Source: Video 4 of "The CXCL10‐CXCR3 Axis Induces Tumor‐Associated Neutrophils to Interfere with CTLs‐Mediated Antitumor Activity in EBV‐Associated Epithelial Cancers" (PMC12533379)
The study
The authors ask how epithelial cancer cells with or without Epstein-Barr virus (EBV) affect human neutrophils, including release of neutrophil extracellular traps (NETs, webs of extracellular DNA with granule proteins), and how neutrophils affect T-cell killing of tumour cells.

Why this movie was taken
It is one of eight time-lapse videos of a NET formation assay. Neutrophils freshly isolated from healthy donors' blood were set in a matrix (10% Matrigel, 10% PureCol, 80% supernatant) and covered with supernatant containing SYTOX Green. Green is SYTOX Green, a DNA dye that does not enter intact cells, so it marks extracellular DNA or DNA of cells with broken membranes. Grey appears to be transmitted light. The set compares supernatants of EBV-negative (HK1, AGS) and EBV-positive (HK1-EBV, AGS-EBV) cancer cells, and DNase I, which digests DNA. The caption does not say which condition this video shows. Single panel; spinning-disk Z-stacks every 10 min for 4 h (25 frames); no clock or scale bar is visible.

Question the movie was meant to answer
Do neutrophils in this condition release DNA during the recording, and if so when, where and in what form?

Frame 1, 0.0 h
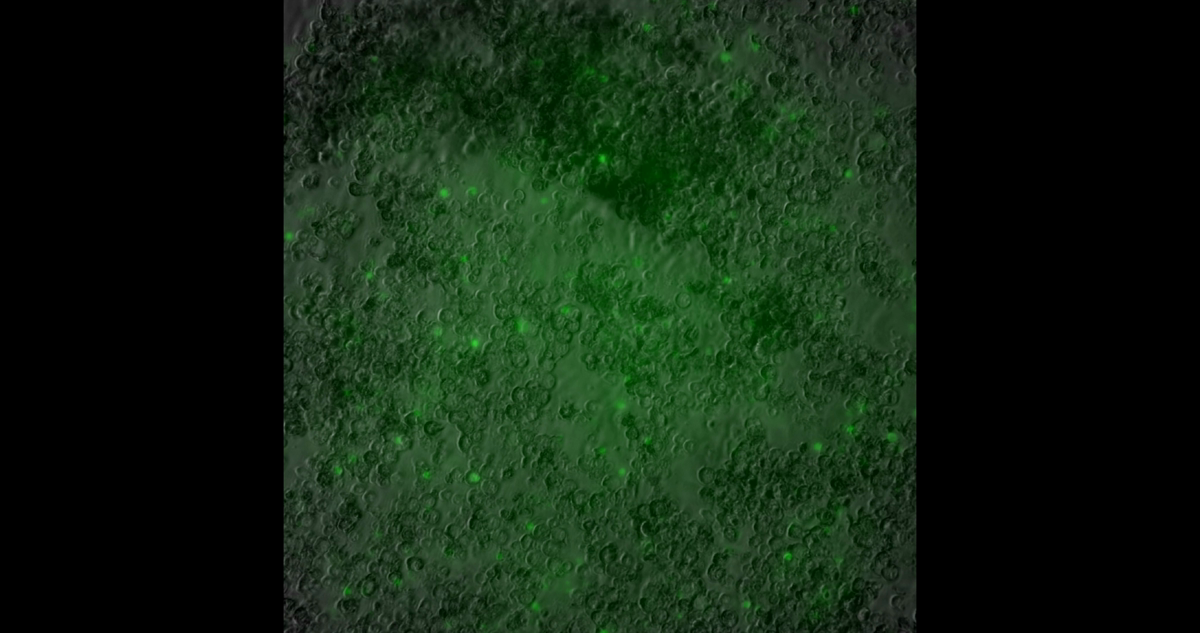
Human neutrophils, short-lived blood cells primed to kill microbes, sit here in a thin collagen and basement-membrane gel soaked in cancer-cell supernatant. Each carries a lobed nucleus of tightly packed chromatin and granules loaded with elastase and myeloperoxidase. In other work, strong stimuli drive these enzymes, often with oxidants and the histone-modifying enzyme PAD4, to loosen the chromatin; the nuclear envelope and then the plasma membrane give way, and DNA spills out as a NET, usually over one to several hours. The experiment asks whether factors in this supernatant, whose EBV and DNase status we are not told, push the cells down that path.

At the start, the great majority of neutrophils have intact membranes: hundreds of rounded cells, some spread singly and others packed into dense clumps, exclude SYTOX Green. A few dozen compact spots, mostly the size of a cell or its nucleus, mark DNA already accessible to the dye. These are probably cells damaged during isolation or embedding, though very early NET-forming cells cannot be excluded. I see no strands or spreading webs. The broad glow is brightest over cell-free gel near the centre. It may be free dye, but SYTOX Green has little fluorescence until it binds nucleic acid, then brightens more than 500-fold (PMC5574961), so dissolved or out-of-focus DNA could contribute too. Either way it was there before recording began and serves as the baseline.

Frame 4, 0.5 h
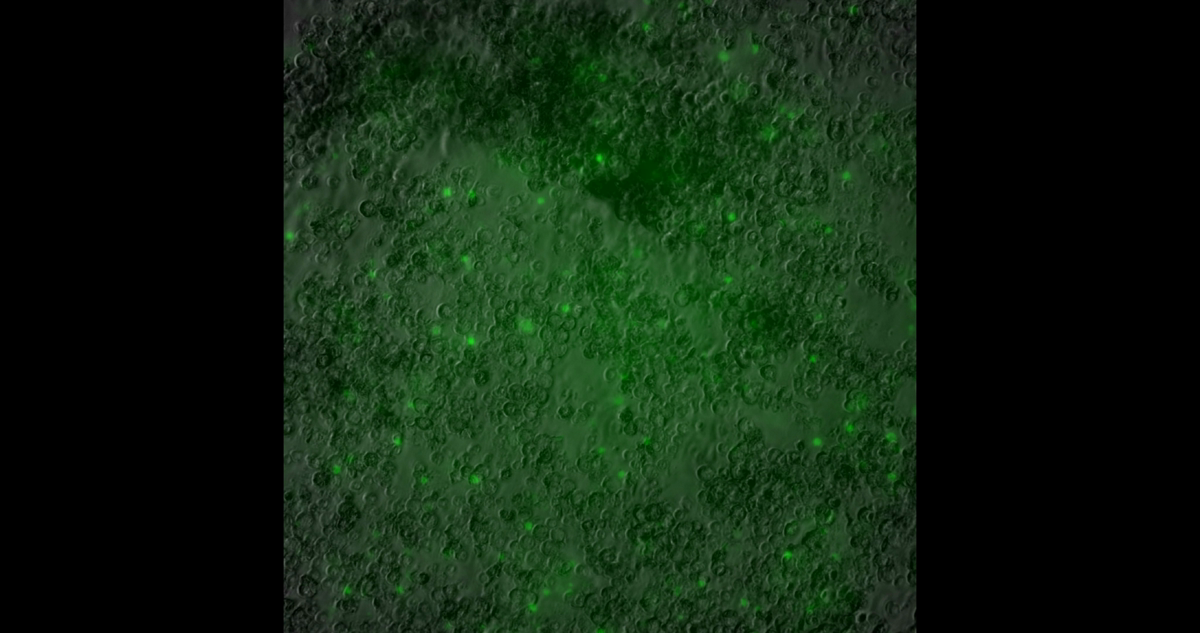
Nearly all the neutrophils still keep their membranes sealed after half an hour, so this supernatant has not triggered a rapid, synchronous release of DNA. Roughly ten cells, mainly in the right half of the field, have newly become clearly SYTOX-positive, appearing one at a time and then staying lit as compact, nucleus-sized spots. Each has probably lost membrane integrity, but a compact spot cannot separate early NET formation from necrosis or late handling damage.

Most cells that were positive at the start remain in place with similar size and brightness, as expected of dead cells whose DNA is still held together. One broader, softer patch left of centre becomes rounder without covering more area, so its chromatin is not visibly spreading; a small focus change or rotation could alter its outline. Meanwhile, unstained neutrophils shift and regroup between frames, which suggests many are alive and motile, beyond the very small drift of the whole field. No strands or webs have appeared.

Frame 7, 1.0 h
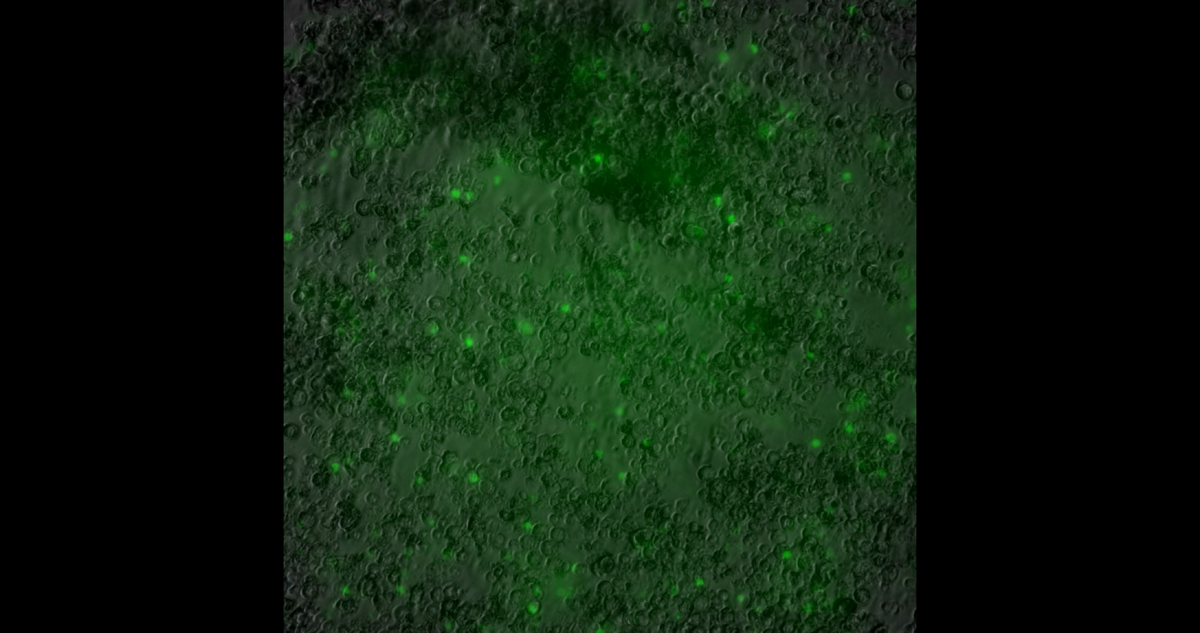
Neutrophils are still losing membrane integrity only one at a time, and after an hour most continue to exclude SYTOX Green. One cell beside the dark central clump turns positive at about 0.8 h and stays compact, next to an already positive neighbour. Its dye entry fits either membrane rupture late in NET formation or ordinary necrosis. A second form of staining is also emerging: faint, soft discs slightly wider than a cell, several of them toward the right edge. They could be cells whose chromatin has loosened, or compact nuclei blurred at another depth.

Living neutrophils are probably moving some of the dead ones. Two positive cells left of centre close roughly half the gap between them by 0.8 h, then stay together, while other stained cells hardly move. Cells with ruptured membranes should not crawl, so neighbours or local gel movement more likely carried one of them.

The broad patch left of centre keeps the same size and brightness, so its DNA is neither spreading nor being lost. A diffuse patch near the lower edge is now clearer; it could be decondensed DNA or an out-of-focus cell. No strands extend from any cell.

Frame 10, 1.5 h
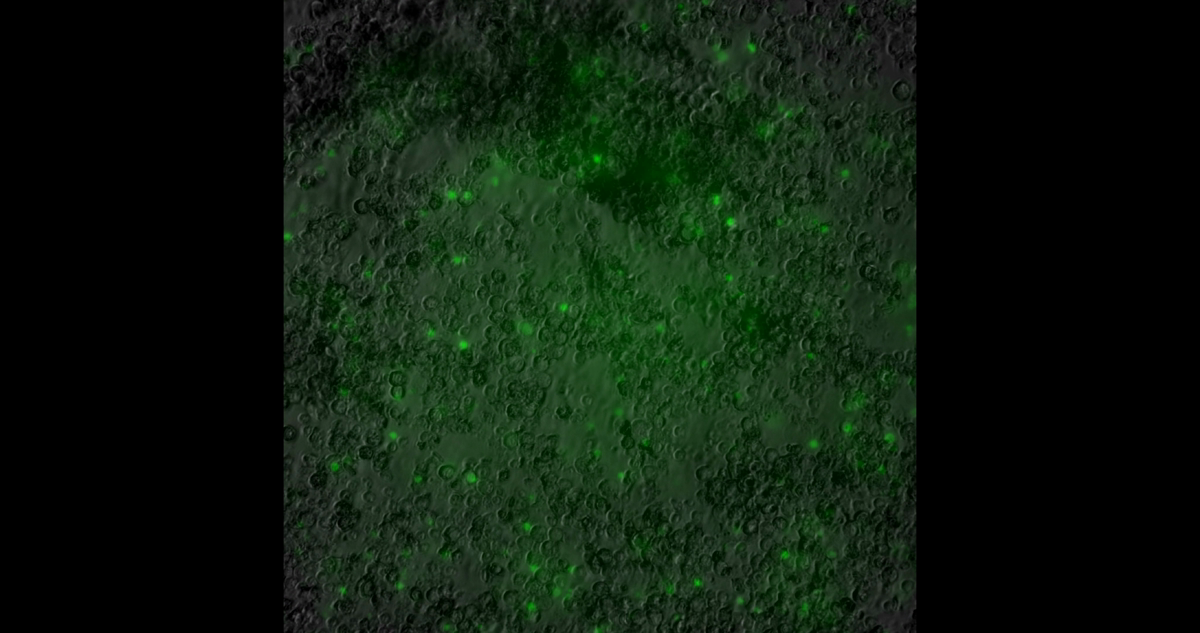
Most neutrophils still have sealed membranes at 1.5 h, so this supernatant is producing sparse cell death rather than a spreading wave of DNA release. Near the lower edge, one more cell becomes clearly SYTOX-positive by about 1.3 h and stays lit. Left of centre, a faint second spot becomes distinct beside an already positive cell from about 1.2 h. It could be a neighbour losing membrane integrity or a separate nuclear lobe or fragment of the same dying cell.

The diffuse patch near the lower edge now looks smaller and sharper. That favours a dead cell coming into focus over decondensing chromatin, which should broaden as it unfolds.

Several dead cells left of centre shift together by about half a cell width while others barely move, supporting local gel movement as one cause of their displacement. Living neutrophils pulling on the collagen may contribute. The pair that came together earlier remains side by side, and no strands or webs are visible.

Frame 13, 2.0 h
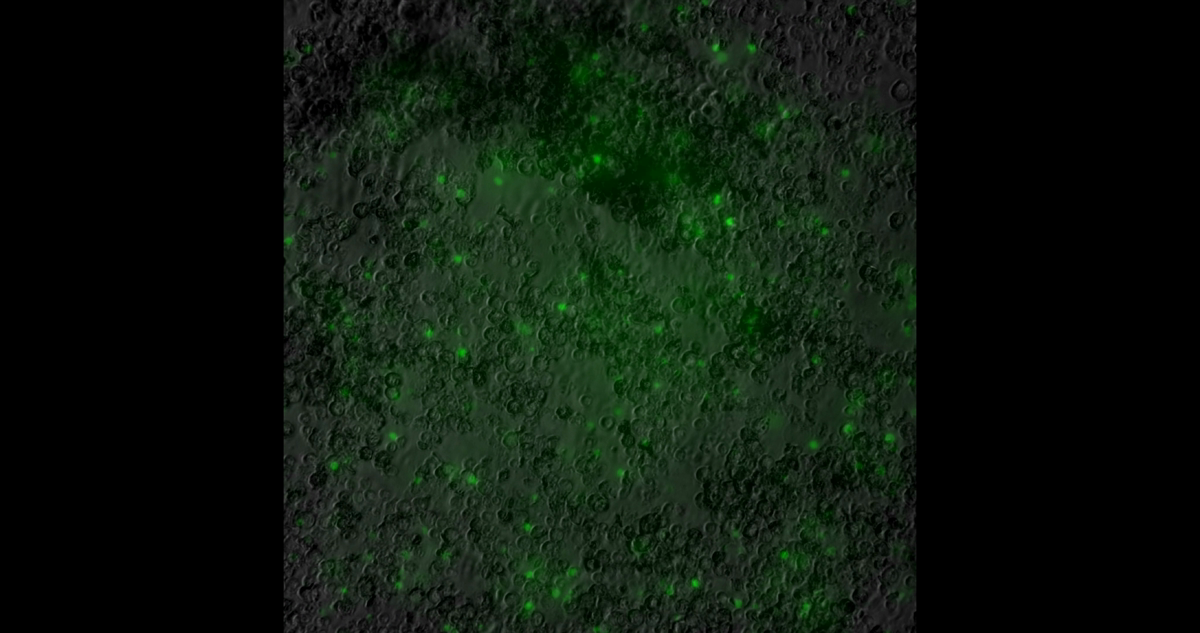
Living neutrophils are probably reshuffling dead ones. The two SYTOX-positive cells that came together earlier sit inside a clump of unstained neutrophils. They stay close until 1.8 h, then at least one moves by more than a cell width in ten minutes, widening the gap, while stained cells just outside the clump barely shift. Gel movement alone, which I favoured for the earlier group shift, cannot easily explain such a local jump; crawling neighbours pushing or dragging a dead cell fit better.

Death remains sparse. A faint spot at the edge of the dark clump brightens by 1.8 h, and another compact spot sharpens beside a diffuse one near the top. Each may be a newly permeable cell or one coming into focus.

The faint second spot seen at 1.5 h is no longer distinct, so I cannot count it as a separate death. The broad patch left of centre begins to fade rather than spreading. The diffuse glow drops by about a third in this half hour while compact nuclei keep their brightness, so dimming of all SYTOX signal cannot explain it. Dye being taken up by DNA, or dissolved DNA bleaching, diffusing away or being digested, are possible. Two hours in, most cells still exclude the dye, and no strands or webs are visible.

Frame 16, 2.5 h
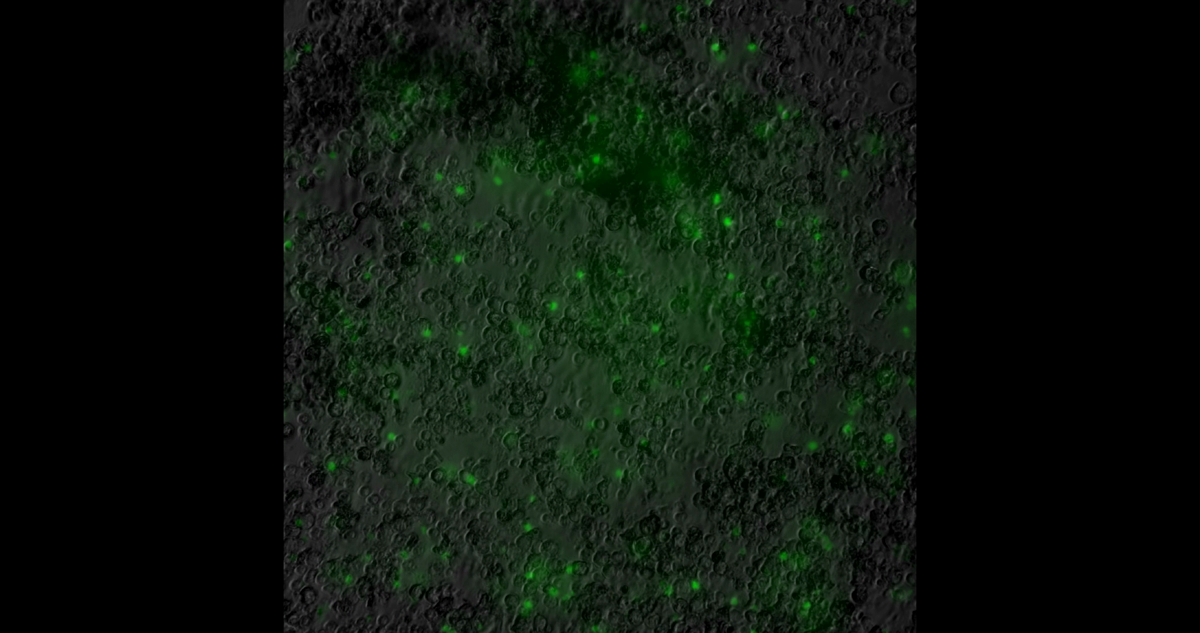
Neutrophils are still losing membrane integrity sparsely at 2.5 h, with no spreading web of released DNA. Beside the small clump just above centre, a faint cell becomes a distinct SYTOX-positive spot by about 2.2 h and stays lit. It has probably become permeable, although a move into focus would look similar. Between centre and the lower right, one soft spot sharpens while a neighbour fades, so some apparent gains and losses probably reflect cells changing depth.

In the dark clump right of centre, staining forms a short row of three or four beads, a little over one cell long, and brightens by 2.5 h. The upper beads lie within a rounded outline slightly wider than most cells, with a faint halo of dye around them. A permeable neutrophil showing the separate lobes of its nucleus fits this better than an extruded strand, though neighbouring dead cells or nuclear fragments are possible. The row does not lengthen.

One compact dead cell near the centre shifts by over half a cell width, more than most others, consistent with tugging by live neighbours. The diffuse central glow weakens, giving no sign that free DNA is accumulating there.

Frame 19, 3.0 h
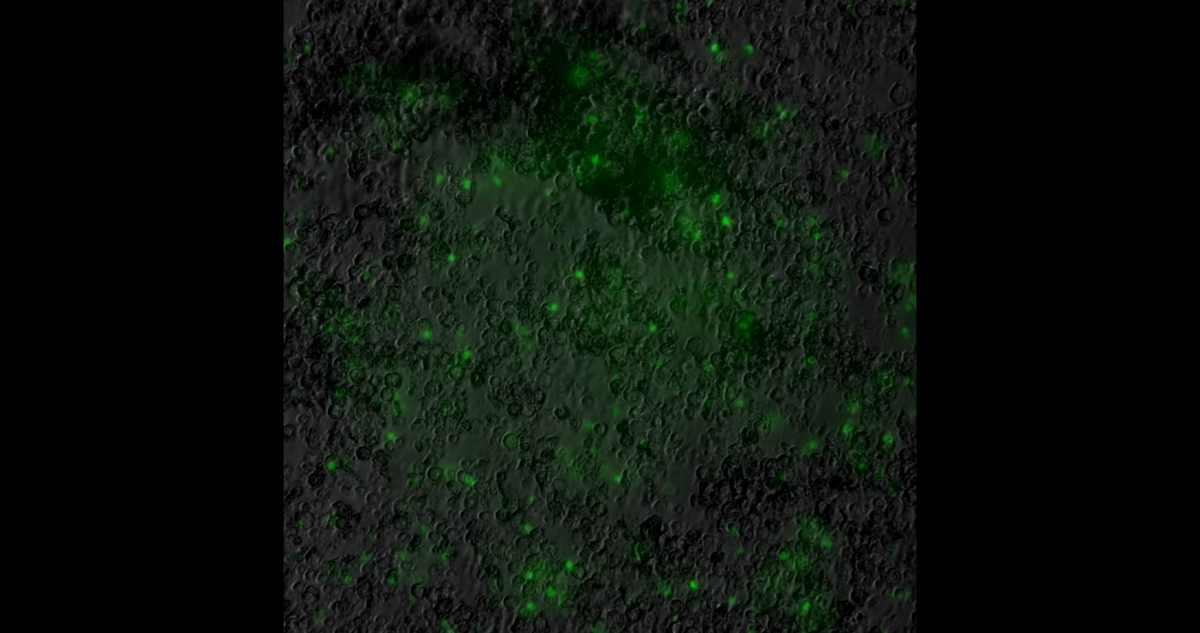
The neutrophil population remains mostly intact at 3.0 h, and living cells are probably still rearranging around the dead ones. One SYTOX-positive cell embedded in the small clump above and left of centre shifts by about half a cell width, ending nearer the clump's edge, while stained cells on either side hardly move. Another dead cell below it slides by a similar amount in a different direction. Such uncoordinated shifts fit local pushing and pulling better than one drift of the gel.

In the dark clump right of centre, the beaded row draws together instead of lengthening: two bright lobes now sit inside a stronger, cell-wide halo, with a smaller spot just below. This fits the lobed nucleus of one permeable cell with some chromatin or dye spreading through its body, and argues against an extruded strand.

DNA staining in the central clump becomes broader and stronger from about 2.8 h, with soft edges. Left of centre, soft staining also builds beside a compact dead cell from about 2.7 h. Loosened chromatin from dying cells is possible, but so are dead cells out of focus as the clumps regroup. A faint smear at the left, now one to two cells long, is equally uncertain. No clear strands or webs have formed.

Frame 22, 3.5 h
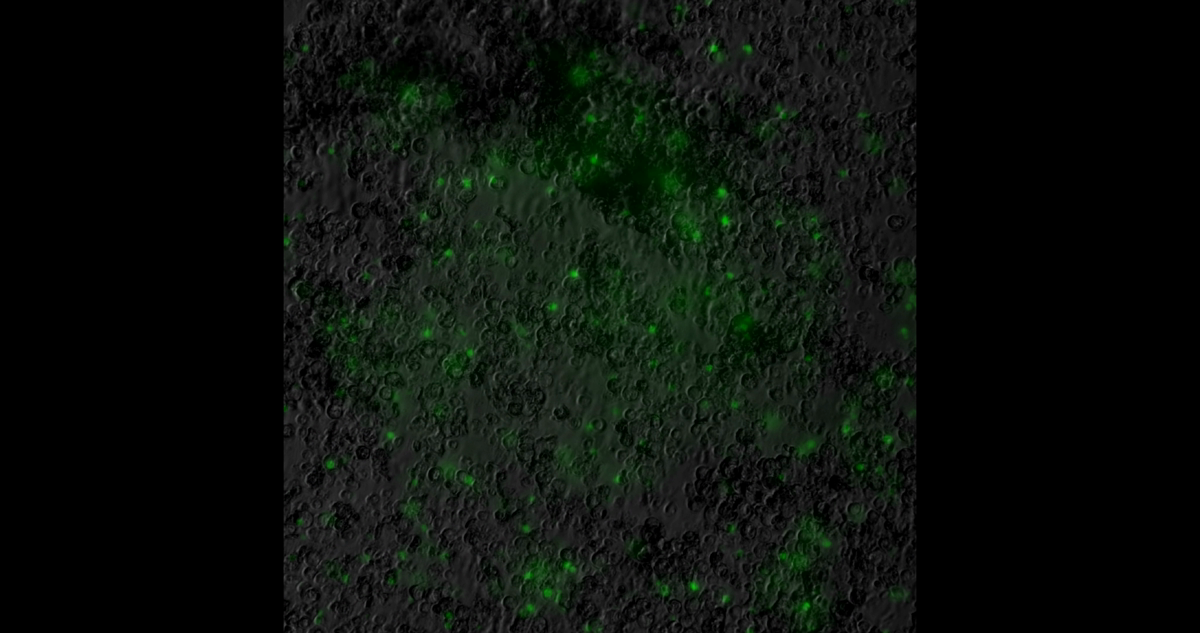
More sites now look like loosened chromatin than the compact deaths that dominated earlier, though most neutrophils still exclude SYTOX Green. Toward the lower left, a soft, speckled patch slightly wider than a cell is clear by 3.2 h where there was almost no signal before 3.0 h; it brightens until 3.5 h without widening. Left of centre, the staining beside an already positive cell peaks at about 3.2 h and is slightly weaker by 3.5 h.

In NET formation known from other work, chromatin can decondense inside the cell before the plasma membrane breaks, so dye entry would reveal a broad patch at once. That fits the first site, where the full width is present from the start and only the brightness grows, although a dead cell carried beneath a cluster, blurred by its neighbours, could look similar.

In the dark clump right of centre, the two bright lobes dim while the halo filling the rounded cell around them stays strong. The total staining there is nearly unchanged, so this cell seems to be spreading its DNA out rather than losing it. The signal in the upper-left clump also broadens, again with soft edges. A dead cell beside the dark clump at centre shifts by roughly half a cell width. The central glow weakens further, and no clear strands or webs extend between cells.

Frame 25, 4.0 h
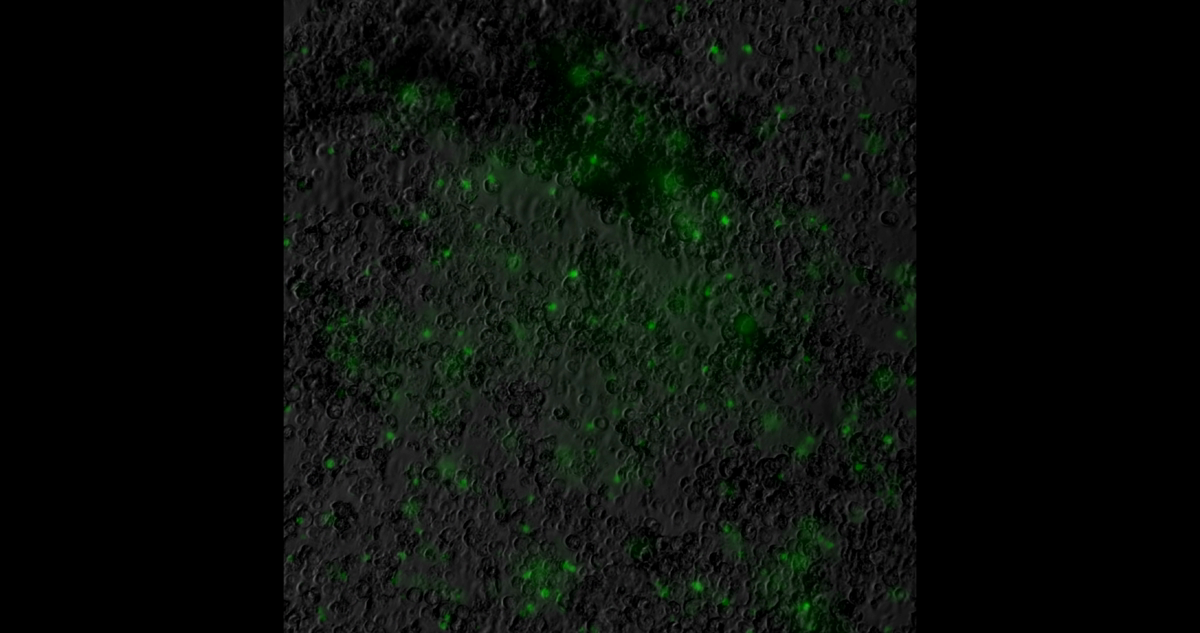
One neutrophil gives the clearest view yet of chromatin loosening. In the dark clump right of centre, the two bright nuclear lobes of 3.5 h melt into an even disc that fills a rounded, sharp-edged cell by 4.0 h. The peak brightness falls by about a third while the total staining holds, so the DNA has probably spread within the cell instead of escaping. In NET formation known from other work, lobes merge and chromatin swells until it fills the rounding cell, then the membrane bursts (PMC6138659). Here dye had entered while the lobes were still distinct, so nuclear swelling in a necrotic cell is an alternative, and no strand leaves it.

Above and left of centre, a faint smear becomes a soft, cell-sized disc by 3.8 h and persists without spreading. The stained cluster left of centre fades, weakening its reading as growing DNA release.

Living neutrophils remain mobile: one unstained cell overlapping a compact positive spot pulls away by 3.7 h, then returns beneath it by 4.0 h while the spot barely moves. This may be probing of a dead neighbour or chance crawling.

Over four hours, compact dead nuclei accumulate slowly and soft, cell-wide discs become several times more numerous, but I see no clear webs. Weak NET induction or DNase digestion could each explain that; the movie alone cannot tell them apart.

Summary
Neutrophils exclude SYTOX Green while their membranes hold; dye entry marks a ruptured cell or released DNA. In NET formation known from other work, the nuclear lobes merge and chromatin swells to fill the cell before the membrane bursts (PMC6138659). Here, most neutrophils excluded the dye for four hours. A few dozen bright compact positive cells were present at 0 h, probably partly from handling, and their number roughly doubled by 4.0 h. New ones appeared singly, such as the cell beside the dark central clump at about 0.8 h. About two thirds of the early spots could be followed to the end with their DNA still compact, while unstained neighbours kept moving and probably displaced some of them.

A second form grew more strongly. Soft discs slightly wider than a cell rose from about six to about 35, steadily from the first hour and not only late. Many brightened in place over hours at constant width. One cell right of centre showed separate nuclear lobes merging into an even disc between 3.0 and 4.0 h, with its total staining conserved. Meanwhile the diffuse glow fell by about nine tenths after 0.5 h, although compact nuclei stayed as bright.

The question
The movie answers partly. Neutrophils do expose DNA during recording, as scattered compact nuclei throughout and as cell-wide discs that accumulate from about 1 h. The discs are compatible with loosened chromatin still held near its cell, but I see no strands or webs, and necrosis or blur could produce some of them. Dye alone cannot prove a NET, since no granule protein or citrullinated histone is marked.

Five companion videos, also unlabelled by condition, help place this one. Videos 1 and 3 gain many more soft discs (from under 20 to about 80 each), and in Video 3 diffuse staining floods the field. Videos 2 and 6 gain none overall, and their glow falls as it does here. Falling glow in Videos 2, 4 and 6, but not in 1, 3 or 5 as a sustained loss, would fit DNase I in the even-numbered videos. That is a guess: bleaching, dye uptake and different display settings are not excluded. The movie cannot show whether EBV shaped this outcome.

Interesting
1. A permeable cell's DNA passes from separate lobes to an even, cell-filling disc in about an hour without losing signal. This resembles chromatin decondensation, but the dye entered before the swelling, not after it. Confidence: moderate for the sequence, low for NET formation over necrosis. Test: label membrane and chromatin separately, image every minute, and inhibit PAD4 or elastase.

2. Dead cells inside clumps move independently, including a jump of over a cell width by 2.0 h. Live neutrophils may push, drag or probe them. Confidence: moderate for local displacement, low for purposeful contact. Test: label live cells, add gel-embedded beads to track matrix movement, and block motility.

3. Diffuse glow disappears while compact nuclei keep their brightness. Soluble DNA may be digested or diffuse away while packed chromatin resists, or free dye may be consumed. Confidence: high for the pattern, low for the cause. Test: repeat with and without DNase I, and with a cell-free gel containing dye and known DNA.

